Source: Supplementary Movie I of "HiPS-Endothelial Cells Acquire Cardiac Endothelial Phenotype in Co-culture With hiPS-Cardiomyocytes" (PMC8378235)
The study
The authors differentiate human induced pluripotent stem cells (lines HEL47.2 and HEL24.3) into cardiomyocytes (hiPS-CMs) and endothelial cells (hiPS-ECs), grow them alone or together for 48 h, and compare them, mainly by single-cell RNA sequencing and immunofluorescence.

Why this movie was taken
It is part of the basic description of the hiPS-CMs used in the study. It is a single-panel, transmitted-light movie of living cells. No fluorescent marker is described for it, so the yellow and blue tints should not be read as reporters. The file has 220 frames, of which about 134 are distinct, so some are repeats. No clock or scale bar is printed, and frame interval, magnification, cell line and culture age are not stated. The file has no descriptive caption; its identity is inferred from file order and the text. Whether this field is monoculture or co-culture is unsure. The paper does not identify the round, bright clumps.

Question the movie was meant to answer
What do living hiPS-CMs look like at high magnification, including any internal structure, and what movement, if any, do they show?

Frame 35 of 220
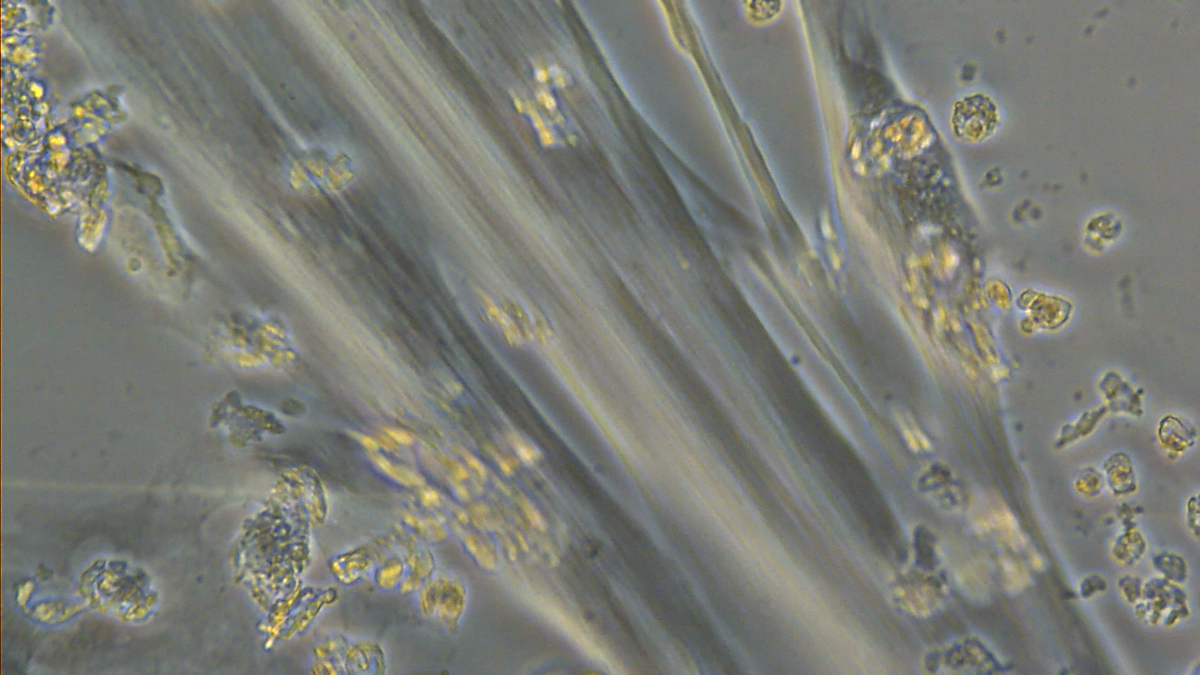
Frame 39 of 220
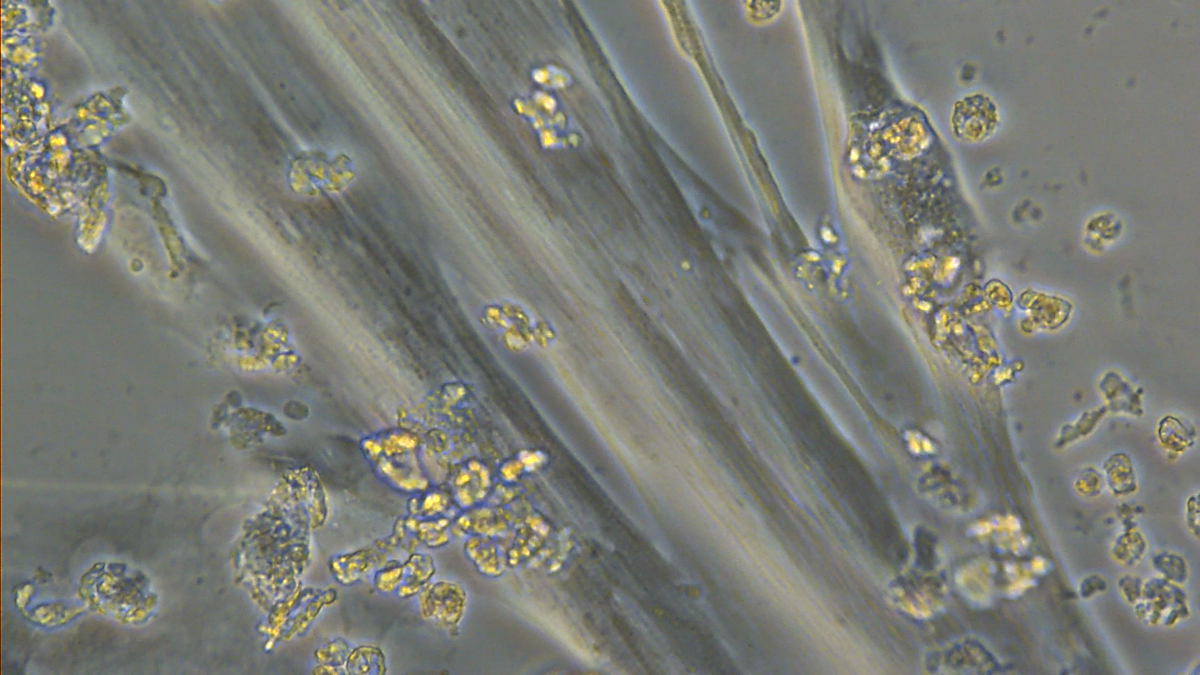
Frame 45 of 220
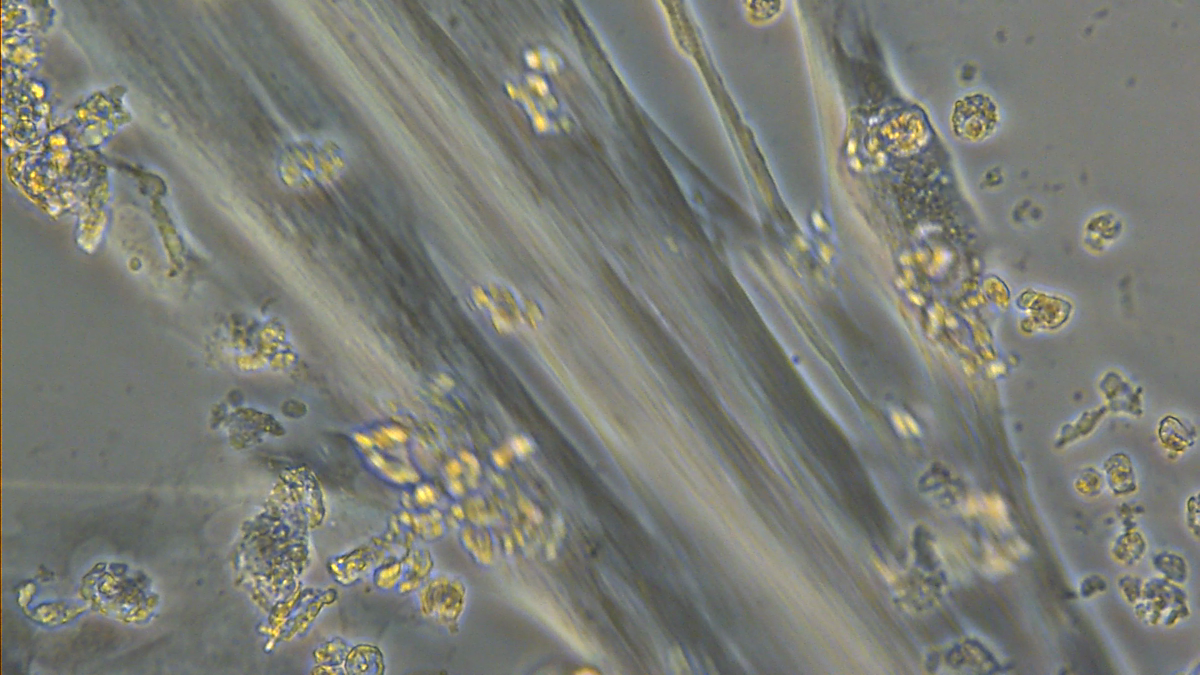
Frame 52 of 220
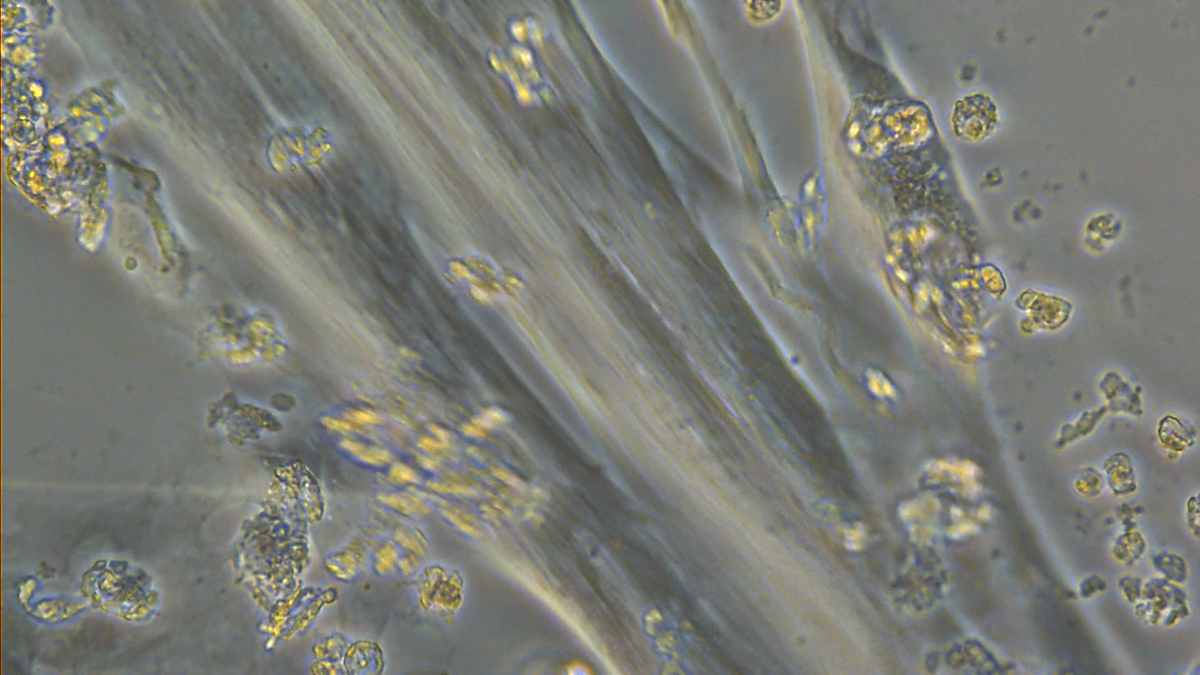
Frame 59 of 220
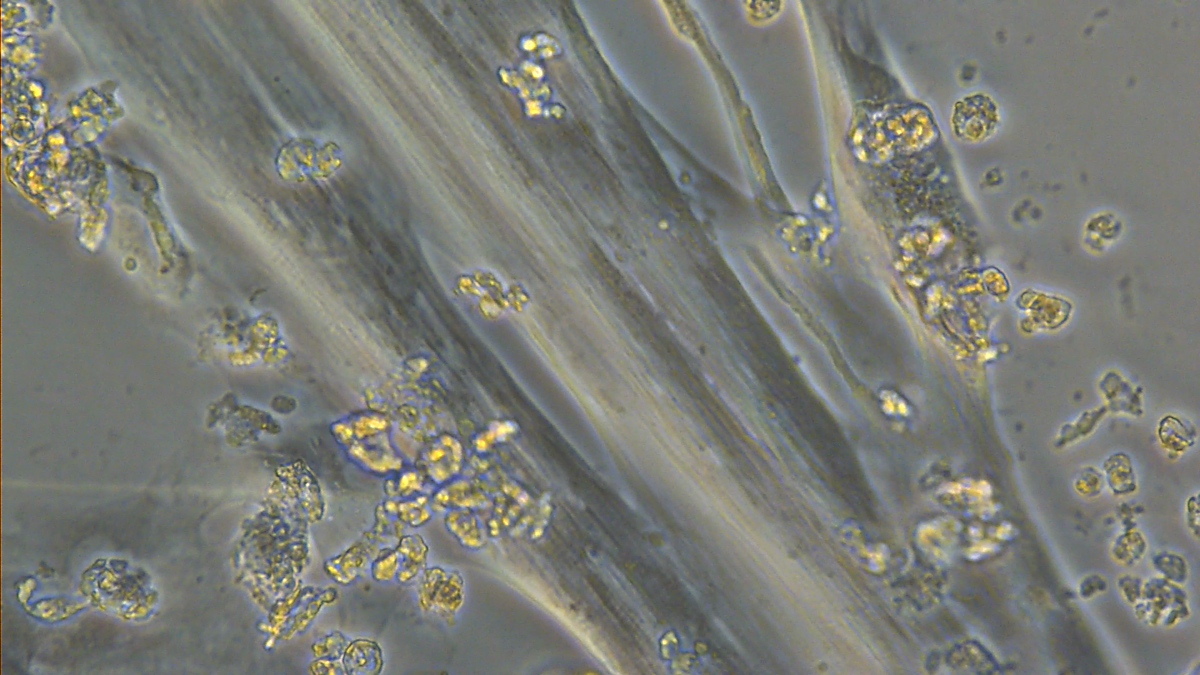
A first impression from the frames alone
The segment lengthens early in each beat, then shortens past rest late in the same beat. Seen in frames: in all three beats the attached clumps first move apart along the fibres (frames 39, 106, 167). They then return through rest, lie behind it (52, 120, 184) and settle at their old places, while loose debris stays put. Established knowledge: in whole hearts, early systolic lengthening followed by late or post-systolic shortening marks myocardium that is weak or activated late relative to its neighbours. Stretch can also raise force after a delay (stretch activation). A heavily damped passive strip should recoil to rest and stop. Inference: this segment may be a reproducible small model of mechanical dyssynchrony, in which stronger or earlier cells outside the field stretch it and its own sarcomeres shorten late. The alternatives are a second activation within each beat and a purely mechanical alternation between opposing neighbours. The background does not describe this pattern.

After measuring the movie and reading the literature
Heart-cell strip is stretched, then shortens past rest
In three of three beats filmed in one field, a strip of lab-grown human heart muscle is first stretched, its striations moving about 8% further apart, and then shortens slightly past its resting length; why it does so was not tested.

What is missing comes first. The cause was not tested: that needs calcium or voltage timing, force, or a local myosin block, and a wider field. This is one field and three beats, and the other movie mostly shows plain shortening.

The observation itself holds. In three of three beats the strip runs toward the lower right, returns through rest, lies behind it and settles, while debris at far right stays within about 1 px. It is not simple sliding: 9 of 13 marker pairs lengthen and then shorten past rest in every beat. Two pairs run in the opposite order, one barely passes rest and one is spoiled by a creeping clump, so strain is uneven.

The strongest evidence comes from the cells' own striations. Their spacing is 8.5% above rest early in each of three beats, with 15 of 16 non-overlapping patches on the long side. Late in the beat the pooled value is 2.5% below rest, with 12 of 16 patches on the short side; taken singly, the change excludes rest in two of three beats. Synthetic images show that the method recovers known stretches at most blur levels but can fail at some, so the late value deserves less trust than the early one. A free strand gives an independent sign: straight in the outward stroke, kinked in the late stroke, three of three beats.

Sarcomeres that lengthen at the start of a beat are being pulled, and most likely by tissue outside this field. The later shortening is probably, not certainly, active: the lower-right end then lies behind rest, so an anchored neighbour would be over-long and should resist. That anchoring is unseen, and recoil of a prestressed strip is not excluded. Late activation, the first reader's further step, is not shown; weaker or slower cells switched on together would look the same. Most of the central motion enters across the top edge, so the strip is part of a larger system.

In Video_2, 76 of 3,101 overlapping block pairs show a weak version, against 1,510 that only shorten.

The paper uses the movie only to show regular sarcomeres in beating cells. The principle is known from hearts and from coupled muscle pairs. In stem-cell cardiomyocytes, single sarcomeres over-lengthen although whole myofibrils did not, and passive stretch has been suggested in sheets. What remains new is a label-free striation readout of both strokes in connected cells: a new example of a known kind, not a new mechanism.

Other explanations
1. Rigid sliding: excluded by changing striation spacing and gaps.
2. Drift, focus, repeated frames: far-right debris stays still, duplicates removed. Tilt would need an unseen resting slope of about 23 degrees to hide 8.5% lengthening (geometry). Under 3% for the early stretch; the smaller late change is more exposed to blur, about 10%.
3. Same-time activation with weak or slow-relaxing cells in the field: fits everything; about 45%.
4. Late activation of the field or upstream bundle: fits everything; about 40%.
5. Stretch activation or stretch-enhanced force: fits the order, nothing separates it; could add to 3 or 4.
6. Passive recoil of a prestressed strip, if the neighbour's resting tone falls below baseline after its beat: about 20%. Passive accounts exist for the whole-heart version (PMC8393947).
7. Two activations per beat: not required by one out-and-back cycle but not excluded without electrical data; about 5%.
These overlap and need not sum to 100%.

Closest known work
Nearest in pattern: PMC8393947 (opened at passages), review of early systolic lengthening and postsystolic shortening in hearts. Same two strokes and same open question, active or recoil; differs in scale.
PMC4821177 (opened at passages): 'duplex' work on coupled unlike heart muscles; cites Wiggers on early apical contraction stretching later-activated base. Same mechanism; isolated muscle and models.
PMC13574337 (opened at passages): hiPSC cardiomyocytes on micropatterned gels; single sarcomeres often lengthen past rest, whole myofibrils never did. Here the average over connected cells does.
PMC7511828 (opened at passages): motion maps of hiPSC-CM sheets; suggests the central region may be passively stretched. Closest in system; passages read show no striation spacing and no shortening past rest.
PMC8828044 (opened at passages): asymmetrically paced human engineered heart tissue; authors could not detect mechanical dyssynchrony.
LEFT AS NEW: only the label-free striation readout of both strokes in connected hiPSC-CMs, from one field.

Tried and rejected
Two automatic striation fits kept none or 6 patches because thresholds were too strict; replaced by patch-averaged spectra with a blur test and non-overlapping patches with block resampling. Single late frames: 52, 56 and 121 had intervals including rest; 113, 116, 120 and 123 gave no reliable peak; 177 and 181 gave about 0.92 with peaks no higher than control and were not used as evidence; 187 gave 1.00. One run returned nothing. Markers 'mid' (creep), 'bottom' and 'clumpL_lower' (poor match) rejected. No times or micrometres are given because neither interval nor scale is stated. Searches returned no identical finding, but cover only titles and abstracts of open papers.

